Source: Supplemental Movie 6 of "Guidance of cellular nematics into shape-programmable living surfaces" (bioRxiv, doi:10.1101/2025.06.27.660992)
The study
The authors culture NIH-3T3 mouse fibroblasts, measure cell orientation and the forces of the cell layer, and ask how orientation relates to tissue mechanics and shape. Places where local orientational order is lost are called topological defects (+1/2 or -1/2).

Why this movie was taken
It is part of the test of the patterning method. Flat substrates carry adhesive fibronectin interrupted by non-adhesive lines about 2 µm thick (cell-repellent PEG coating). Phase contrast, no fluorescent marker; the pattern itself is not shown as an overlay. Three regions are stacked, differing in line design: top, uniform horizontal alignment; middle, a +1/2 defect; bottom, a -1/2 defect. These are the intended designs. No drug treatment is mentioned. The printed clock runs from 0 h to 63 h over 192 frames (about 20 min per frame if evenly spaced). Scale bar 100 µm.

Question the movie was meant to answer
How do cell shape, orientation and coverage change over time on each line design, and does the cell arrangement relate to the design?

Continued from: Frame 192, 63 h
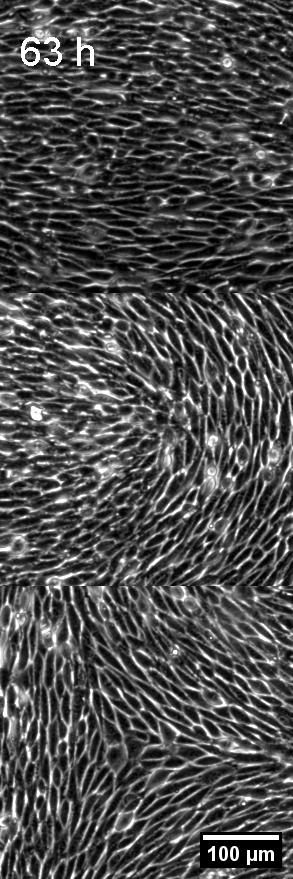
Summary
NIH-3T3 fibroblasts attach to fibronectin, spread and polarise; the adhesive tracks between PEG lines probably bias this by contact guidance. At 0 h most cells are rounded, except in the middle region, where spindles already follow the bend. By 7 h, while many cells remain separate, all three regions show their expected axes. Cells then multiply, with conspicuous division around 29 to 36 h. Mitotic cells round and retract, and their daughters mostly respread along the local axis, often within an hour but more slowly when crowded. The top region stays mostly horizontal; its order dips near 21 h, when crosswise daughters lie there, is strongest near 46 h and slackens slightly as cells shorten. Around the +1/2 core, the rows alternate between a V and a rounder arc while the core wanders within about 60 to 70 µm, including a slow drift of about 50 µm toward the upper flank after 46 h. The -1/2 centre is still open at 36 h, narrows by 46 h and closes around 51 to 55 h. By 63 h each region is an essentially confluent sheet of shorter cells, still dividing, its order probably reinforced by neighbour contact.

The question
Coverage rises from sparse cells to a closed sheet. In the -1/2 region about half the field is covered from 7 to 22 h, about three quarters at 36 h and nearly all by 51 h; the +1/2 region is almost full by 40 h. Cells change from round to long spindles, then shorten as they pack, while local orientation persists. The arrangement matches each design: horizontal at the top (about four fifths or more of the cell-edge signal within 20° of horizontal at most times from 4 h), a bend around a +1/2 core, and three bundles meeting at a -1/2 junction. The movie answers this clearly: 7 h shows order before crowding, 30 and 36 h show it through division, and 51 and 63 h show it at confluence. It answers only partly whether the lines cause the order, because the pattern is not visible and there is no unpatterned control here.

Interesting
1. Misaligned cells usually regain the local axis, in two ways: upright cells branch and turn without rounding (top region, 10 to 12 h), and crosswise daughters reposition or respread (36 to 38 h and 58 to 60 h). Orientation may thus be rebuilt rather than inherited. I am fairly confident of the recovery, less of its cause. Test: track daughters at low and high density, with and without lines.

2. The -1/2 centre fills last, and broad or polygonal cells occupy its junction at 55 to 63 h. Conflicting cues may hinder elongation there, though low initial coverage or slow spreading could explain the late closure. Fibroblasts on ridges also have lower density at -1 defects, which was attributed to shape-dependent division rather than migration [PMC10372565]. The shapes are clear; the cause is uncertain. Test: seed replicates at matched density, then map traction, division and cell shape.

3. The +1/2 core stays within about one extended spindle length despite division and cell turnover, but this does not show that lines pin it. In unpatterned myoblast sheets most +1/2 defects self-propel, though some are stationary [PMC10019763], and in the study's own unpatterned fibroblast sheet on a soft substrate (Supplemental Movie 1) the +1/2 defects also shift by only a few per cent of the field. Confidence in pinning is low, with only one core. Test: compare matched unpatterned sheets, vary line spacing and inhibit myosin.

